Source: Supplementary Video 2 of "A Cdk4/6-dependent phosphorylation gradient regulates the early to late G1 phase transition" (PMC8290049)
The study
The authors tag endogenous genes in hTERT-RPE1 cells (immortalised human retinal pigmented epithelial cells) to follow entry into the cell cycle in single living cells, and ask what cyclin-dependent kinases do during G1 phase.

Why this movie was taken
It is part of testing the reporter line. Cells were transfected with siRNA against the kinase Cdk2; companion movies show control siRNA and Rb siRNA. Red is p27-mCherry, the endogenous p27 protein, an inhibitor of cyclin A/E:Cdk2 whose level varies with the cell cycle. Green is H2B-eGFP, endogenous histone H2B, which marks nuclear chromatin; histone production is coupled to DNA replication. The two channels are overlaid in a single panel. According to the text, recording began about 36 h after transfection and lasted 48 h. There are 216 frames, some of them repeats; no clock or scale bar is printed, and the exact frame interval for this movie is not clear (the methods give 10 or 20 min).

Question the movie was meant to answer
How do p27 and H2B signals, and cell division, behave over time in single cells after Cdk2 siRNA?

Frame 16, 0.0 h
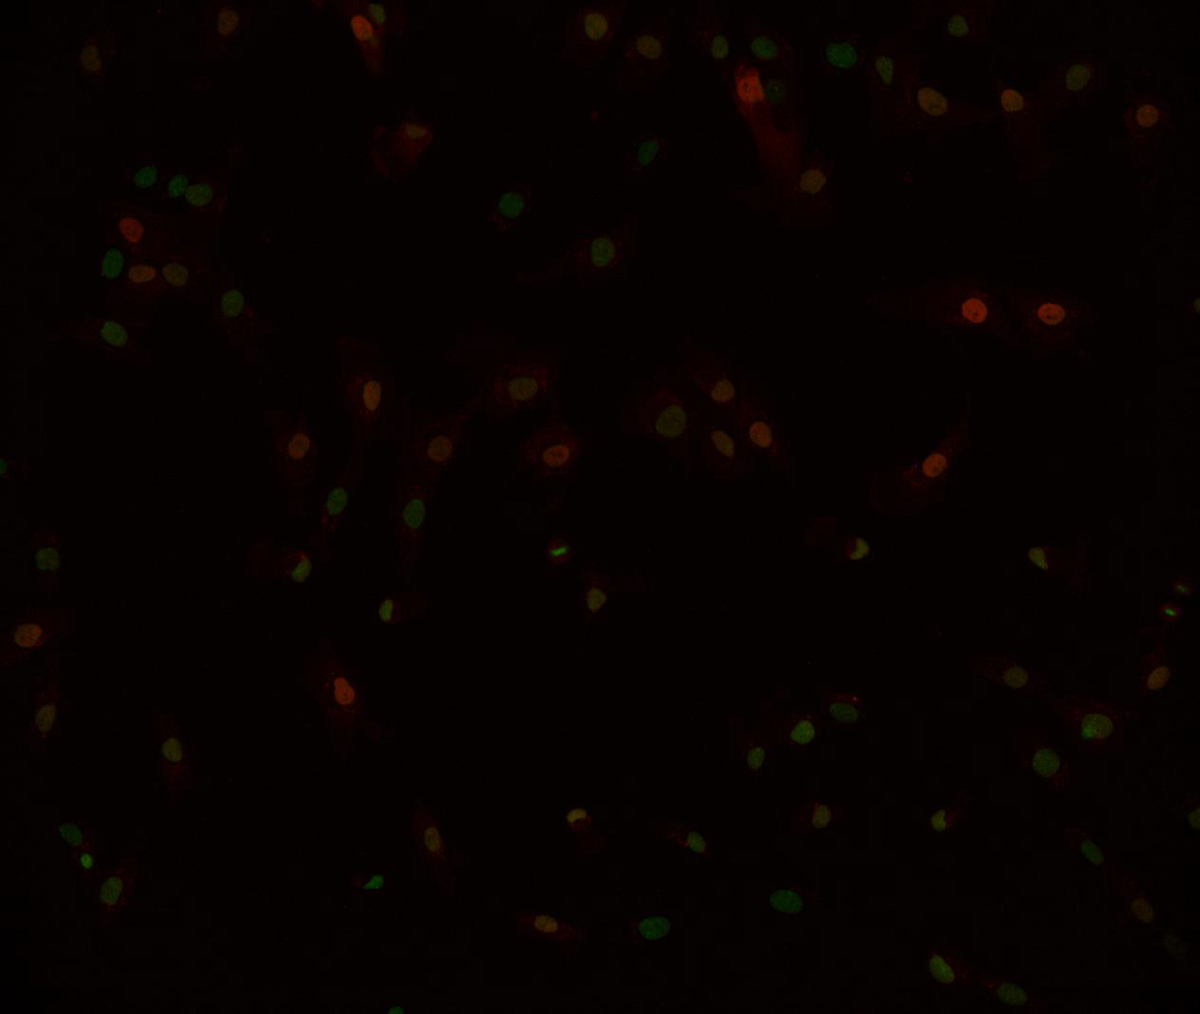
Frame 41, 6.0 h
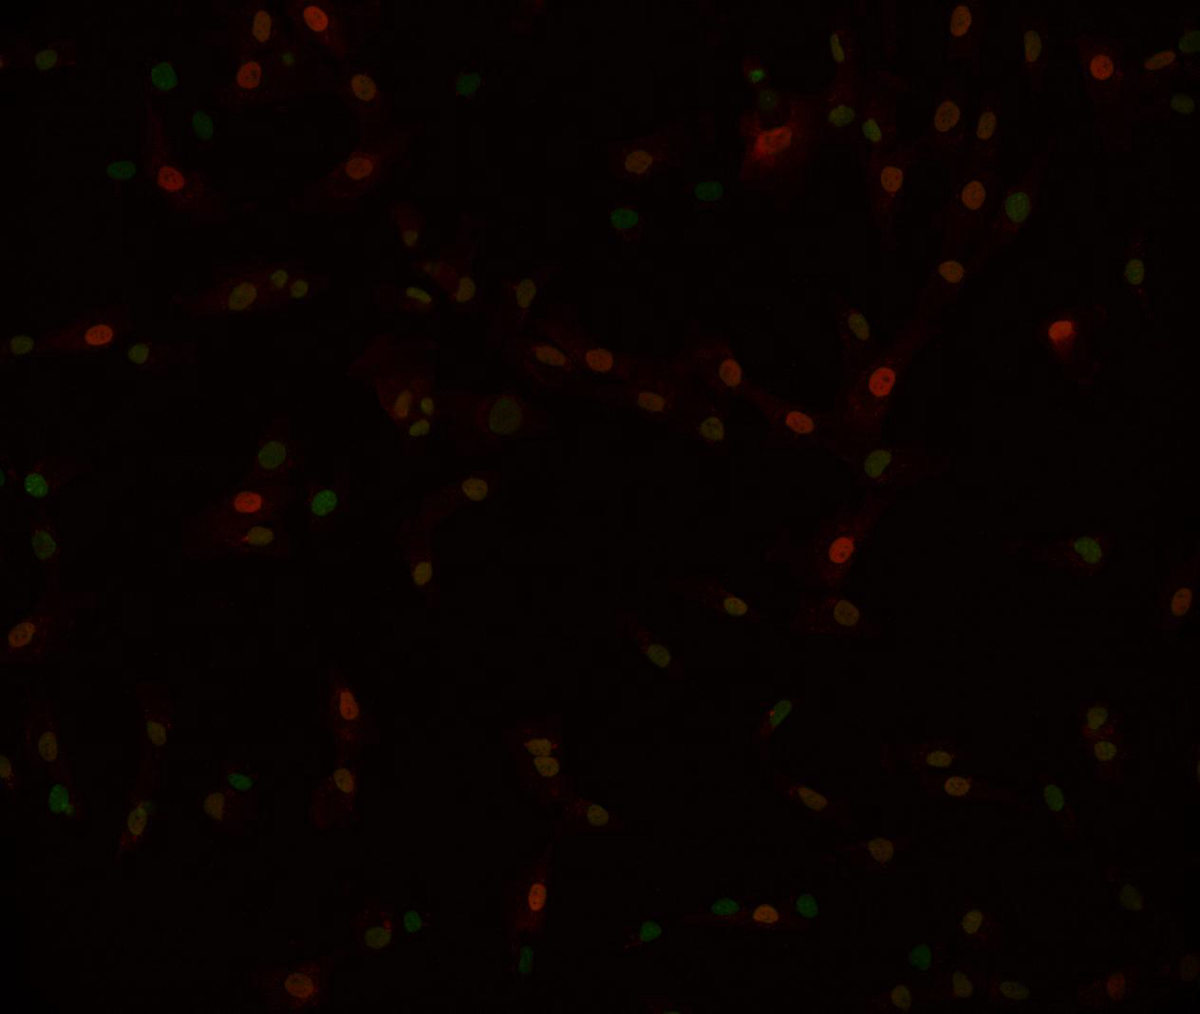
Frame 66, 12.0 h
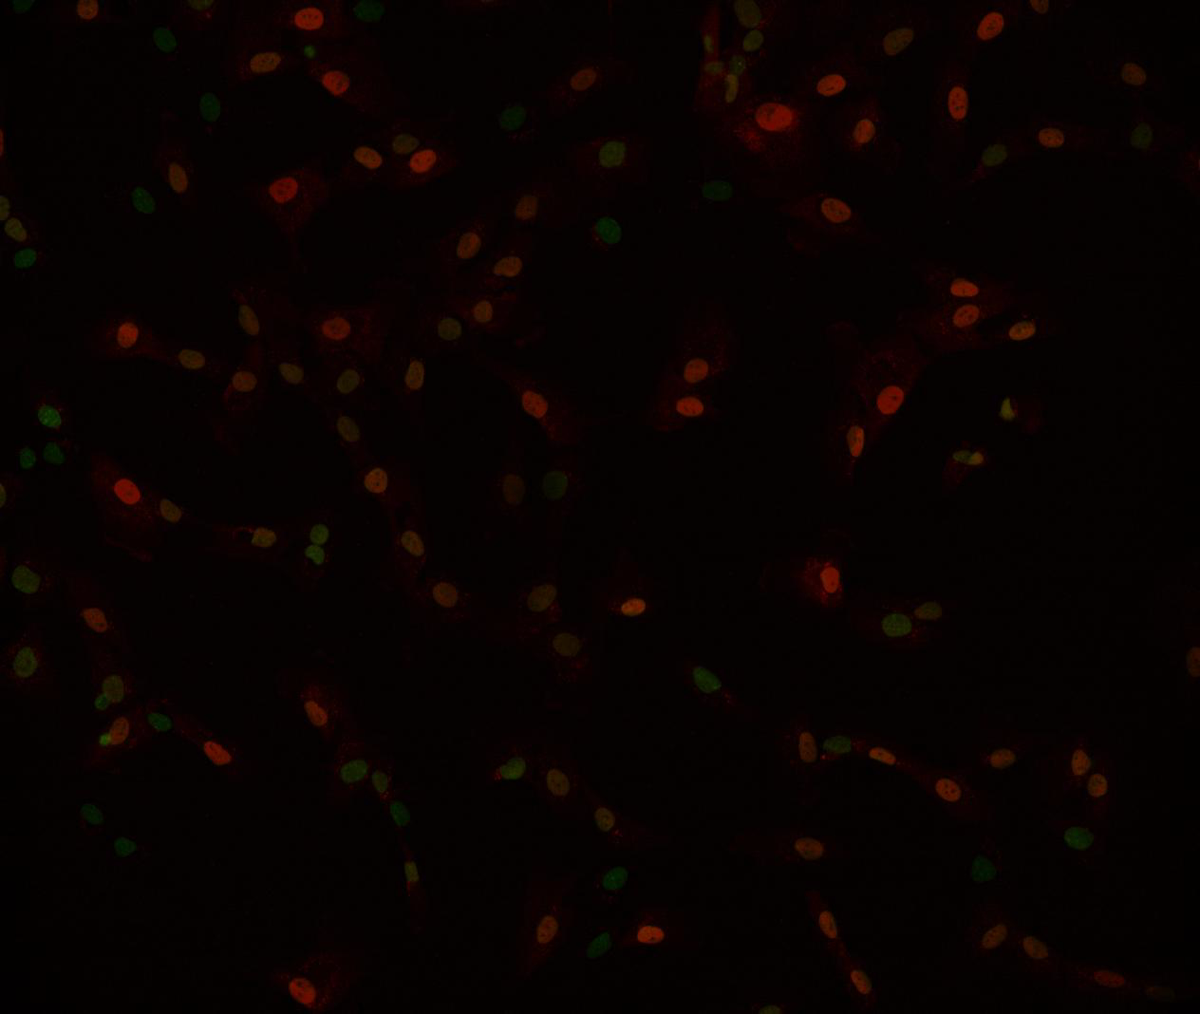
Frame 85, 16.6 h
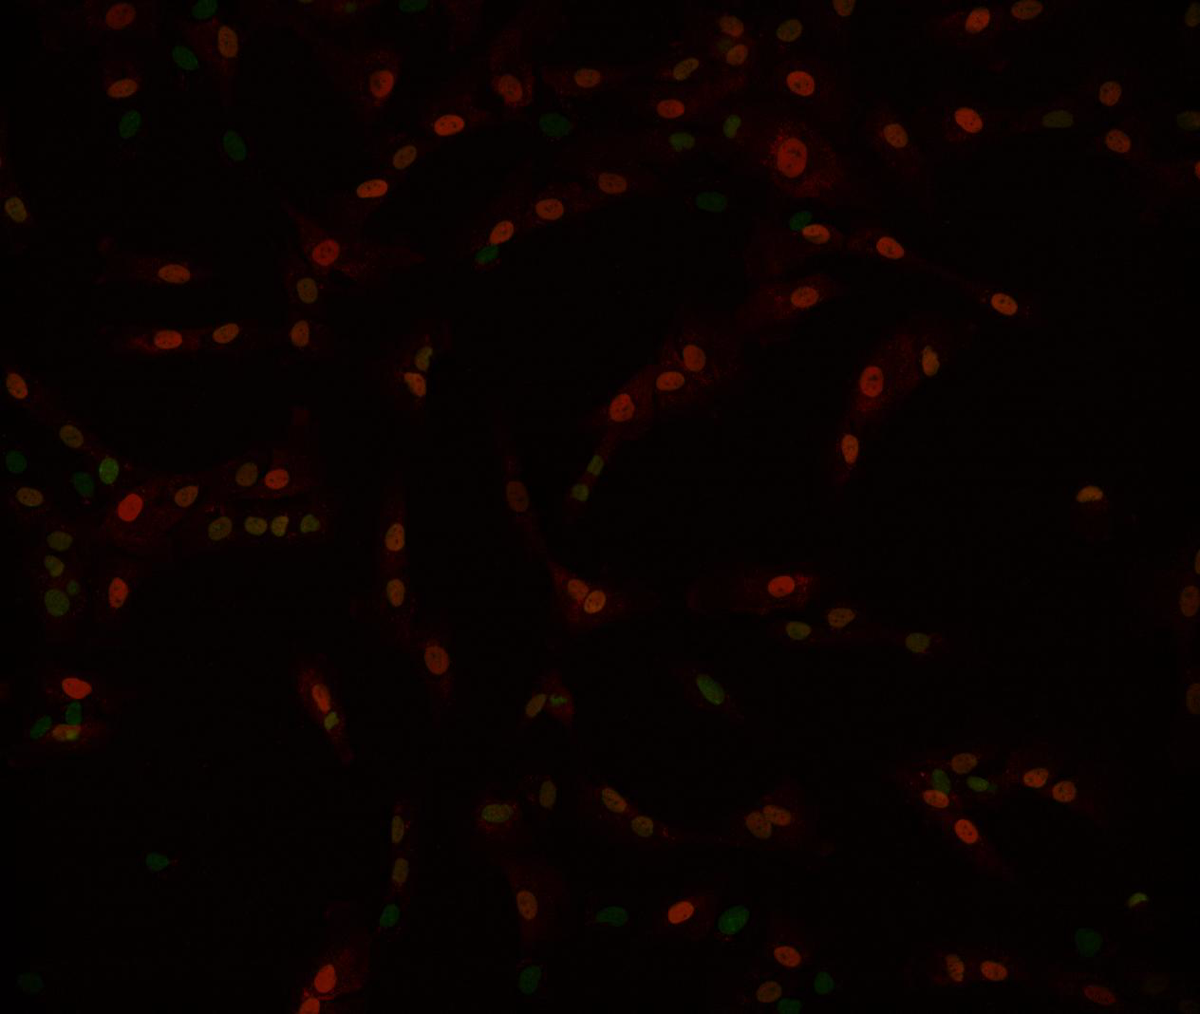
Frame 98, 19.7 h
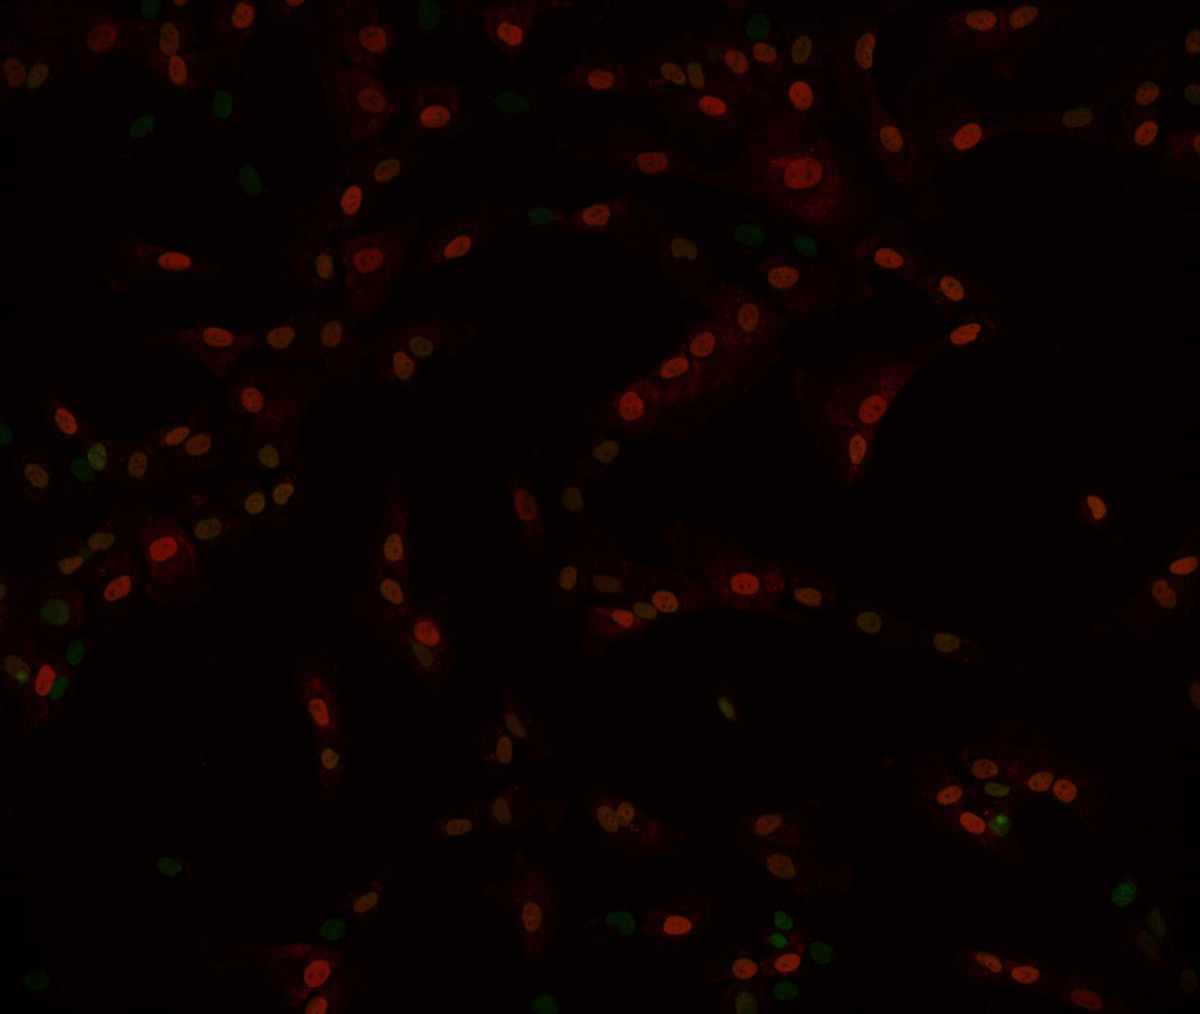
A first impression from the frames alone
Cdk2 siRNA is followed by a near-complete but delayed stop in division, with no trackable p27 loss. Seen: divisions are frequent early (11, 8, 10 and 4 per six-hour block to 24 h), then one at 28.6-29.0 h and none found later. Median nuclear p27 about doubles by 22 h, and intermediate p27 levels empty out. In tracking, 30 control cells lose more than 60% of nuclear p27 and none do here. Known: Cdk2 is often dispensable for proliferation because Cdk1 and Cdk4/6 can compensate, so such a full stop is stronger than simple redundancy predicts. Inference: cells already past S-phase entry finish their cycle, and their daughters then fail to switch p27 degradation on. The surprise is how complete the stop is when some protein would be expected to remain; an siRNA off-target effect or toxicity could also contribute.

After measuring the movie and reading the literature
Cdk2 knockdown halts division, as the paper says
After siRNA against Cdk2, these retinal cells divide for roughly the first half of the movie and then stop almost completely, with p27 high and the histone signal flat; the paper already reports this arrest, although the movie also shows that about a sixth of the nuclei carry almost no tagged p27 and stop too.

First, what could not be tested: this movie has no second siRNA, rescue, Cdk2 protein level or EdU, and there is only one siCdk2 field. Cause and mechanism stay inferred.

What is seen is clear. After Cdk2 siRNA, nuclei rise from 64 to 144 by mid-movie and then stay at 135-141, while control grows from 34 to 326 and siRb from 33 to 211. In viewed crops about two dozen mitoses occur before frame 96, three by frame 104, one doubtful at 110, and a single clear division at frames 135-137, in a cell full of cytoplasmic p27. Every other late candidate, including 91 viewed in a final check, is a dying fragment or a folded or overlapping nucleus. Control candidates continue to the end.

Median nuclear p27 rises 2.7-fold. A sustained fall of over 60% is flagged in 37 of 219 control tracks; of 18 viewed, most are real, some are mixed with divisions. All four flagged in siCdk2, of 174 tracks, look like errors. None of 99 siCdk2 tracks gains more than 40% H2B, against 20 of 101 in control. This points to arrest before DNA replication, though DNA was not measured.

One qualification was missed. About 15% of siCdk2 nuclei form a separate group with almost no red, present in all three movies. In control their number grows from 3 to 62 and they are caught dividing. In siCdk2 the last green-only divisions are at frames 96 and 99; then 29 such tracks show none over 2,284 track-frames. Eight of the 29 have red excursions, explained on viewing by neighbours, debris or hand-offs. They probably lack the tag, so tagged p27 build-up is not needed for the stop; untagged p27 could act. The paper's analysis removed cells without p27 signal.

Cdk2 loss is the simplest cause (about 0.75). Against it as sole cause: dying nuclei, a small fall in count and clumping into cords keep off-target effects or toxicity open, at about one in five.

The main finding is not new. The source states a strong G1 arrest and a dramatic p27 rise, and Supplementary Fig. S1G-I plots both with flat H2B. The completeness is also less surprising than claimed: in the same cell type Cdk2 inhibition raises G0/G1 arrest and impedes S entry, although depletion is often compensated and acts weakly in breast lines. New here are a division time course and a reporter caveat.

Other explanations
1. siRNA off-target effect or toxicity, alone or added (about 0.2). For: one siRNA reagent, no sequence found; dying, condensed nuclei through to the end; count dips from 144 to 135; cells clump into cords not seen in control. Against: most nuclei stay intact; the p27-high, H2B-flat state is specific. Not excluded.

2. Density-driven quiescence (<0.05). Against: siCdk2 stops near 140 nuclei, control divides past 320. Local clumping could contribute.

3. Imaging or tracking artefact (<0.05). For: H2B dims by about 20-25% and 4 false p27 losses arose from tracking. Against: thresholds were scaled to the median nucleus, the frame-136 mitosis was still found, all listed weak late candidates were viewed, and p27 rises, opposite to bleaching.

4. Arrest caused by the mCherry-tagged p27 itself (about 0.05). Against: nuclei without visible tag also stop, while such nuclei divide in control. Untagged p27 could still act.

5. Many escapees from incomplete knockdown. Against: one late division and no H2B gain in 99 tracks; one escapee is compatible.

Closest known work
Nearest: PMC8290049 (source, opened). Same arrest, p27 rise and flat H2B in the same experiment. Left as new: the division time course and the nuclei without tagged p27 that also stop.

PMC3426557 (passages opened): same cell type; selective Cdk2 inhibition impedes restriction-point passage and S entry and raises G0/G1 arrest, with a 48 h treatment reversible. Differs: kinase inhibition, not siRNA; says depletion lets other CDK-cyclin pairs take over.

PMC2816653 (passages opened): CDK2 siRNA gives modest G1 accumulation (1.1-1.4-fold) in four breast lines, none in two, with partial cell death. Weaker, no live p27.

PMC5647392 (passages opened): states Cdk2 is dispensable through Cdk1 redundancy; HCT-116 and U2OS. The contrary expectation.

PMC11808123 (passages opened): CDK2 dependence varies among tumour lines; no RPE1 match in the returned passages.

PMC4802413 (not opened, abstract opening only): p27-Cdk2 double-negative feedback drives switch-like S entry.

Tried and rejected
- 4 apparent p27 losses in siCdk2: rejected as hand-offs, overlap or a fragment.
- Fixed-brightness mitosis counting: rejected because long-lived dying bodies dominate late frames; replaced by median-scaled candidates and viewing.
- Hidden weak late mitoses: tested by viewing the remaining 91 candidates; none convincing.
- Green-only nuclei as S/G2 cells with degraded p27: rejected; red is a separate peak near background, H2B and area match the others, no H2B gain in 20 null tracks (90th percentile 1.01).
- Repeated frames: no exact consecutive repeats.
- Checks gave no usable result and were rerun.
- Control division numbers are detector candidates, not a hand census; only 18 of 37 control p27 losses were viewed, and 18 of 31 control mitosis candidates with null mothers.

